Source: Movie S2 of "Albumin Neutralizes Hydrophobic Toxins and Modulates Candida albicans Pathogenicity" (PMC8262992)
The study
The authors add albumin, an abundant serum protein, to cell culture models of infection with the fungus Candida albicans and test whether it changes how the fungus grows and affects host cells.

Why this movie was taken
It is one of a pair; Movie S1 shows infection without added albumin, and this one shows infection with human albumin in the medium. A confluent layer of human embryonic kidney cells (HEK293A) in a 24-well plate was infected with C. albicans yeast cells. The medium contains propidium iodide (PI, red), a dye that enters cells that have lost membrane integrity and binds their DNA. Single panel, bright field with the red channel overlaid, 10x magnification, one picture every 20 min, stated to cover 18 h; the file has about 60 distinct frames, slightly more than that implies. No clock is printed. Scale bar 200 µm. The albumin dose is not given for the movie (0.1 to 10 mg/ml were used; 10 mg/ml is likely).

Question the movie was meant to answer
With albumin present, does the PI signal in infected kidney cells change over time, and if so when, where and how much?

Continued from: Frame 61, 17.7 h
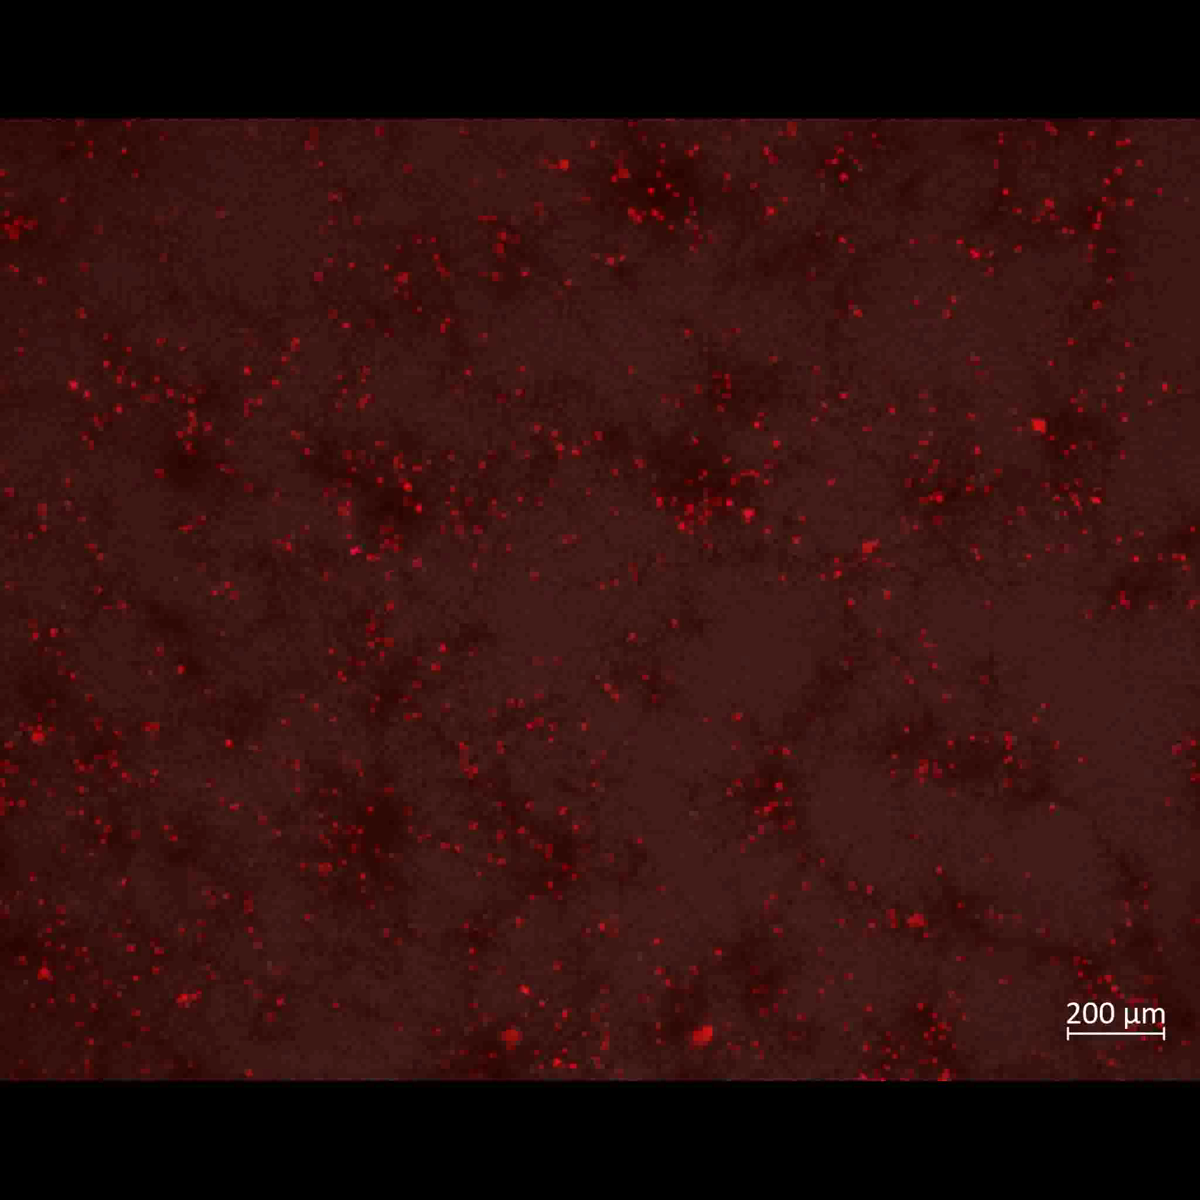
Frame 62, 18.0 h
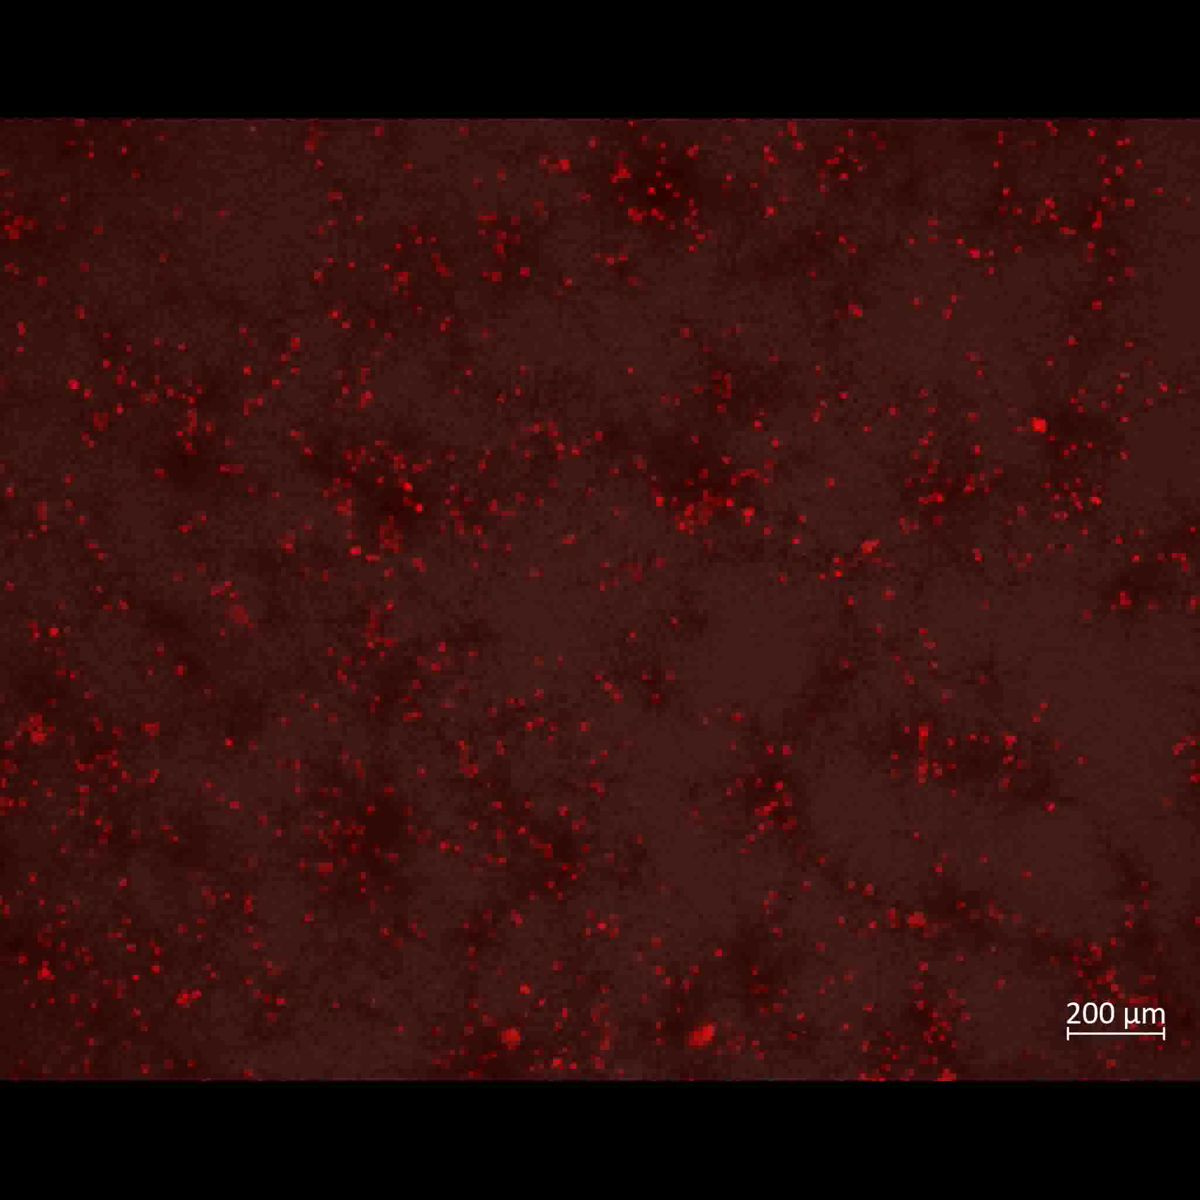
Kidney cells are still losing membrane integrity, but the sheet as a whole survives. PI-positive points reach roughly 830, or nearly 900 with the faintest, against about 755 at 17.7 h. The compressed image is refreshed here, so most of these 70-plus cells stained unseen since 14.5 h; averaged from then, about 50-55 cells per hour were lost, no slower than between 10.9 and 14.5 h. Many older points are also brighter and broader.

New points arise throughout the sheet but are enriched beside dense fungus. At the edge of one colony a small stained group now continues into a row about 100 µm long, which could be neighbouring cells failing along one hypha, though no filament is resolved. A diffuse body about 50 µm wide also appears in open sheet, probably a loose or out-of-focus clump of dying cells.

The fungus has spread a little too: clearly darkened sheet covers about 32% of the field, against 28% at 14.5 h, so growth slowed greatly but did not stop. Most cells still exclude PI. Damage therefore remains partial and is still rising when the movie ends, consistent with albumin restraining candidalysin, but equally with limited invasion.

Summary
HEK293A cells with intact membranes exclude PI, so each stained point probably marks a cell whose membrane has failed. *C. albicans* was expected to form hyphae and injure cells by contact, invasion or candidalysin, while albumin might bind the toxin or alter fungal growth. The sheet began almost unstained (four or five points) and lost only isolated cells until 3.8 h (about 27). Losses then accelerated, to about 180 points at 7.4 h and 480 at 10.9 h, in many small foci and between them. They roughly halved in rate but never stopped: about 640 at 14.5 h and 830-900 at 18.0 h. Apparent standstills before 10.9, 14.5 and 18.0 h arise because compression hides faint uptake until the image is refreshed. Dark patches, probably hyphal microcolonies, became distinct from about 7.4-9.7 h and joined into a network by 10.9-14.5 h, when clearly darkened sheet covered nearly 30% of the field; it reached about 32% at 18.0 h. New staining was enriched near dense fungus, and most of the sheet still excluded PI.

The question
Yes, the PI signal changes. It is near zero at 0.0 h and sparse at 3.8 h, rises at about 40-45 cells per hour to 7.4 h, about 85 per hour to 10.9 h, then about 45-55 per hour to the end (14.5 and 18.0 h frames). It appears as scattered cells and local groups; about half of new cells lie close to dense fungus, the rest in the sheet between. The final count is roughly two hundred times the start, yet probably covers a minority of the sheet. The movie answers when, where and how much, though counts between refreshes are underestimates. Movie S1, without albumin, starts alike but has about 80 points at 3.8 h, 450 at 7.4 h, 1350 at 10.9 h and 2600 at 18.0 h, an undercount because points merge. With albumin the signal is therefore about a third as large at each time, and the level of 450-480 comes about 3.5 h later. Damage is reduced and delayed, not abolished; this is one field per condition.

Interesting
1. Fungal cover and damage partly uncouple: from 10.9 to 14.5 h darkened sheet grows about fivefold while stained cells rise by a third, and cover is no smaller than in Movie S1 despite a third of the PI points. Albumin may neutralise candidalysin, as nanobodies do without slowing hyphae (PMC10936171), or hyphae may grow without breaching cells. The mismatch is fairly certain, though dense fungus may hide PI; the cause is not. Test with *ece1* mutants, added candidalysin with and without albumin, and differential staining of invading hyphae.

2. Damage is patchy, and many cells beside colonies exclude PI for hours. This suggests contact or short-range injury, with cells differing in invasion or membrane repair (PMC8755444). I am moderately sure of the pattern, though some points could be dead fungal cells. Test with fluorescent fungus, confocal imaging and repair inhibitors.

3. Bright bodies 35-50 µm wide appear abruptly (6.8, 8.9 and 16.8 h) or grow over an hour or more (from 13.0 h), and mostly stay put. They could be neighbouring cells failing together or dead cells aggregating. Their presence is clear, their identity uncertain. Test with membrane and nuclear labels imaged every few minutes.

